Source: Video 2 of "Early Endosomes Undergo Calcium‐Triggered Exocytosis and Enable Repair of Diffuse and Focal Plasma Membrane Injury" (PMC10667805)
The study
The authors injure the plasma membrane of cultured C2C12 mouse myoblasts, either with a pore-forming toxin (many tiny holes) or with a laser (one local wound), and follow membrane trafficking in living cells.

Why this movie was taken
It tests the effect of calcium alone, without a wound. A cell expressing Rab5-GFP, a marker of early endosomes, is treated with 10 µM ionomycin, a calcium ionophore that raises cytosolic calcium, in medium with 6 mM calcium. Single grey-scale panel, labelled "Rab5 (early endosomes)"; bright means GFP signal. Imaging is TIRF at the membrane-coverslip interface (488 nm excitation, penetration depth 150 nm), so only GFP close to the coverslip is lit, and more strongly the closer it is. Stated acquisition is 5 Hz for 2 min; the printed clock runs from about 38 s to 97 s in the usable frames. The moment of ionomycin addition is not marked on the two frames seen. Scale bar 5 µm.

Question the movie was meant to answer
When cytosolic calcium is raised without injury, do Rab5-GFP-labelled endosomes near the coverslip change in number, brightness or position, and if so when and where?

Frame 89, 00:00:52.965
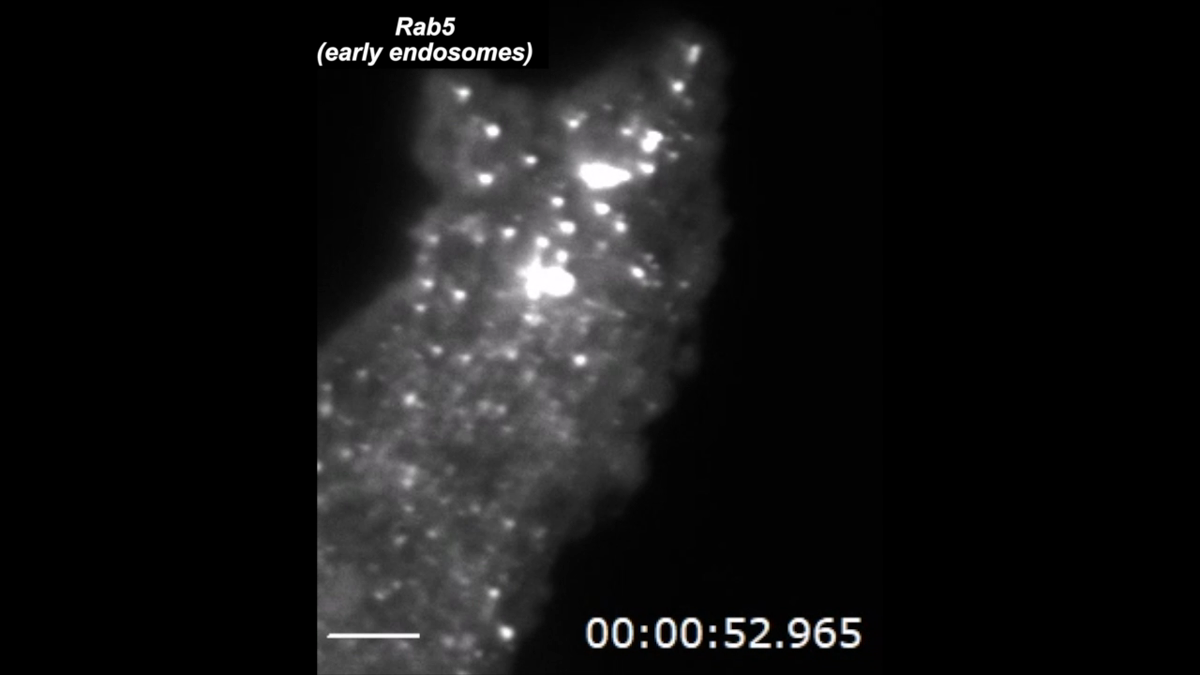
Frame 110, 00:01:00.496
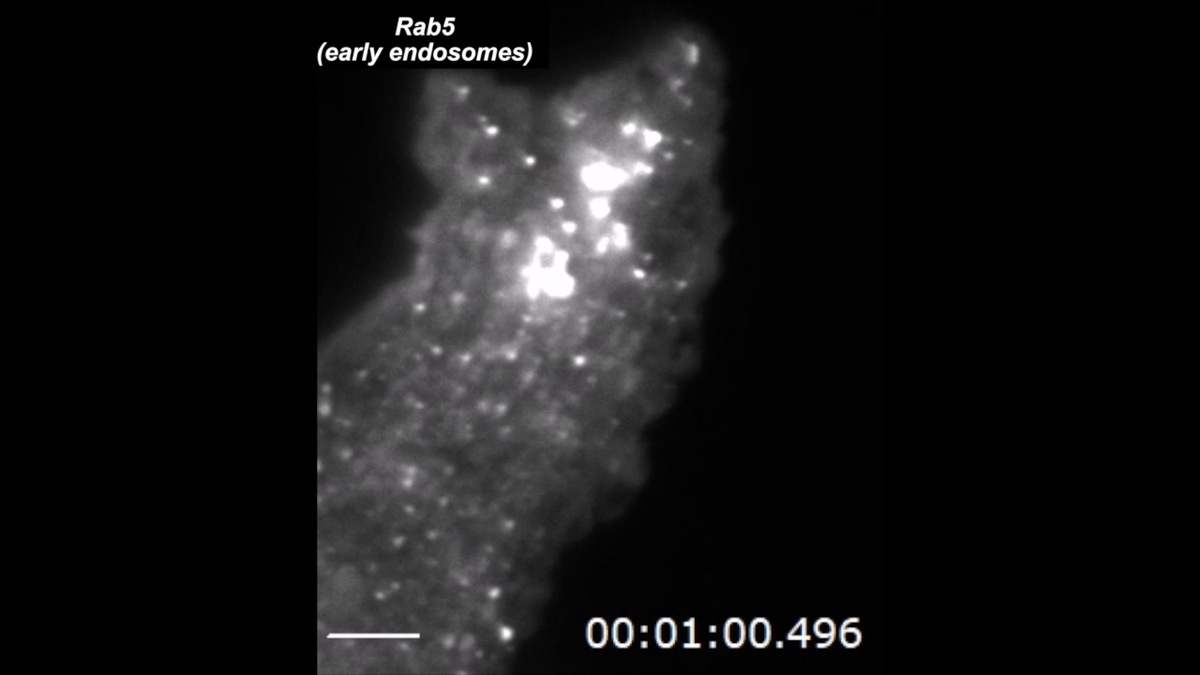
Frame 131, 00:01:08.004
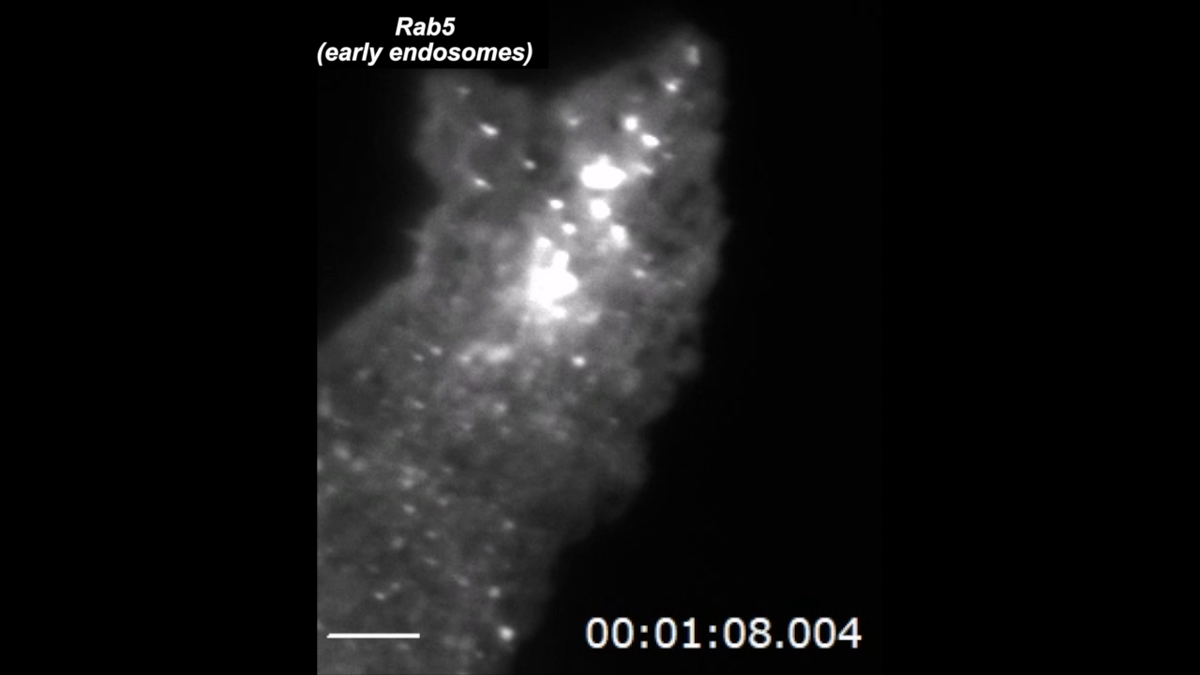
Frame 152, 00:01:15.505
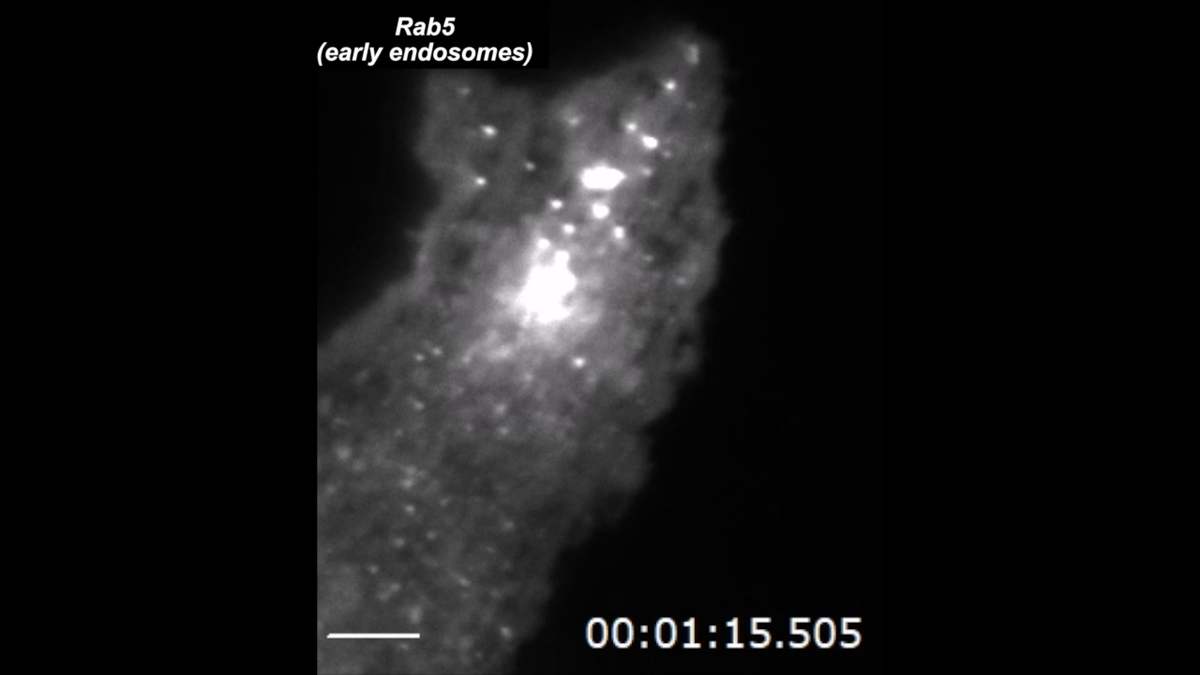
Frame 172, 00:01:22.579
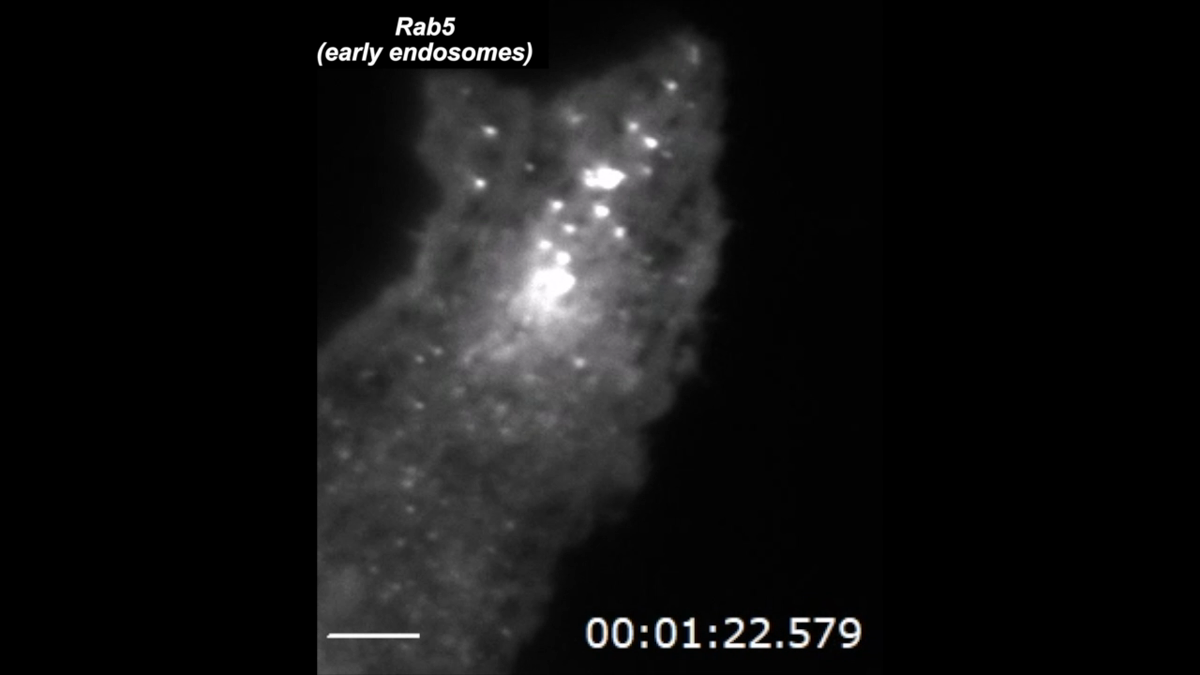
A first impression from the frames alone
Neighbouring left-side endosomes blur together while signal rises centrally and at the right margin. Seen: at about 56-61 s several left-side endosomes go from sharp to broad, faint discs in place and then fade, while endosomes around the two bodies sharpen or swell and right-margin haze rises. Spots elsewhere stay sharp, so whole-field focus drift is unlikely. Inference: the ventral surface or underlying cortex may change height in opposite directions across the cell, lifting on the left and settling centrally and to the right. Such regional reshaping could mimic endosome loss and gain without any trafficking. Individual inward movement or Rab5 spreading after fusion could also broaden the spots.

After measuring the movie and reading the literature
Left vesicles vanish without evidence of membrane lifting
When calcium is raised in one muscle-precursor cell, eleven labelled vesicles on its left side fade, ten of them within about nine seconds, while the haze there brightens; this speaks against that side lifting off the glass, but does not show that these vesicles fused with the cell surface.

After ionomycin, this myoblast loses most of its sharp Rab5 endosomes: 84 of 92 tracked spots fall below half brightness. The first reader noticed those on the left blurring together while the centre and right margin brightened, and proposed that the ventral surface lifts on one side and settles on the other. There is no membrane marker, so height cannot be measured directly.

Part of the observation holds. Ten of eleven left endosomes go between 53 and 62 s, closer in time than random subsets of spots (p=0.03), though neighbours 1.5 µm apart still differ by 5 s. Haze rises around the two bodies and at the right margin. Blurring is rarer than described: 3 of 10 fitted left spots widen, and only one keeps its integrated signal. Width changes show no spatial pattern.

The lifting idea fails on the haze. A lifted patch should dim everything in it, and in a simple simulation a strong lift halves the surrounding signal. Instead left haze rises about 11% around lost spots and 9% at 60 spot-free sites, and the cell edge hardly moves. A slight lift hidden under incoming haze remains possible.

The equal gain at spot-free sites also limits the alternative. The haze is regional, and its timing (near the bodies at 63-66 s, on the right at about 70 s) suggests it spreads from the crowded centre; the left spots are not shown to feed it.

The authors explain the movie as full fusion of endosomes and dispersal of Rab5-GFP into the plasma membrane (Figure 3J), and one enlarged endosome there does broaden and disperse. I keep fusion as the leading reading, at about even odds, because their own test goes against it here. A rise in peak and total signal before loss was found in 1 of 80 lost spots, against 69 of 256 in the laser movie with matched scales, and in 1 of 46 against 49 of 142 when bright spots near saturation are removed. These are single cells with different frame rates, brightness and crowding. Label detaching, or endosomes moving inward, would also fit many losses.

Nearest known work beyond the source is early-endosome exocytosis in wounded endothelium. Loss and dispersal are therefore already in print. What is left is a caution about one movie: disappearance alone does not count fusion. Rab5-GFP with a luminal pH reporter and a membrane marker would settle both questions.

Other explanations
1. Rab5-GFP leaving endosomes without fusion, then spreading near membranes: about 25%. For: 1 of 80 flashes, slow decay, 9 of 10 left spots lose integrated signal. Against: free cytosolic GFP should even out in seconds, whereas a centre-to-edge gradient lasts >20 s and the lower region does not rise; rebinding would be needed.
2. Endosomes moving inward out of the evanescent field: about 15%. For: most left spots dim without widening (7 of 10). Against: does not itself raise haze; not tested by an independent depth channel.
3. Regional membrane lifting on the left: about 5%. For: 10 of 11 left losses cluster in time. Against: left haze rises at spots and at 60 spot-free sites (x1.09); a simulated strong lift halves the same ring (x0.50) while simulated spreading gives x1.03-1.07; no width coherence; edge nearly still. A small lift hidden by incoming haze, or slight settling on the right, is not excluded.
4. Whole-field focus drift: about 2%. Several surviving spots stay sharp (580,360 and 437,350, sigma 3.3-4.2 px from f92), though (466,358) does broaden from f124.
5. Bleaching: part of the slow general decline, not the staggered losses (remaining about 3%).

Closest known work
Nearest: PMC10667805 (source, opened). Same movie, same loss and haze; the authors call it full fusion. Left as new: only the measurements that left losses cluster in time and that the flash criterion is rarely met in this one ionomycin movie.
PMC10161044 (passages opened): early endosomes, including GFP-Rab5, disappear and exocytose after laser wounding of endothelial cells; ionomycin there is used for lysosomes; TfR and VAMP2 stay clustered after fusion; focus shifts on adding DMSO or ionomycin are noted.
PMC439782 (passages opened): ionophore-triggered lysosome fusion by TIRF; membrane protein often stays in puncta, so fusion need not spread label; other organelle.
PMC5525284 (passages opened): TIRF fusion model with slow release; TfR and Langerin, not Rab5.
PMC8106955 (abstract opening only): Rab5 detaches to cytosol during endosome maturation; no calcium trigger in the text seen.

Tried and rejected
Regional lift (haze, spot-free controls, simulation, widths). Whole-field drift or focus. Splicing: only the title card to f46 and duplicate pair 47/48. My first claim that haze brightens because of the local left spots was withdrawn: spot-free sites gain as much (x1.09 against x1.11). The weak global timing cluster (p=0.02) is not significant at <1.5 µm after cleaning (p=0.09). The 23 'kept' detections of a check were mostly clock digits and edge points; the cleaned number is 8. Some Gaussian fits hit the width limit and were filtered. The simulation uses simple spots and a strong lift only. The haze source point is approximate, and several sources probably overlap. Literature searches on calcium-driven Rab5 dissociation and on ionophore-related TIRF height artefacts gave nothing direct.

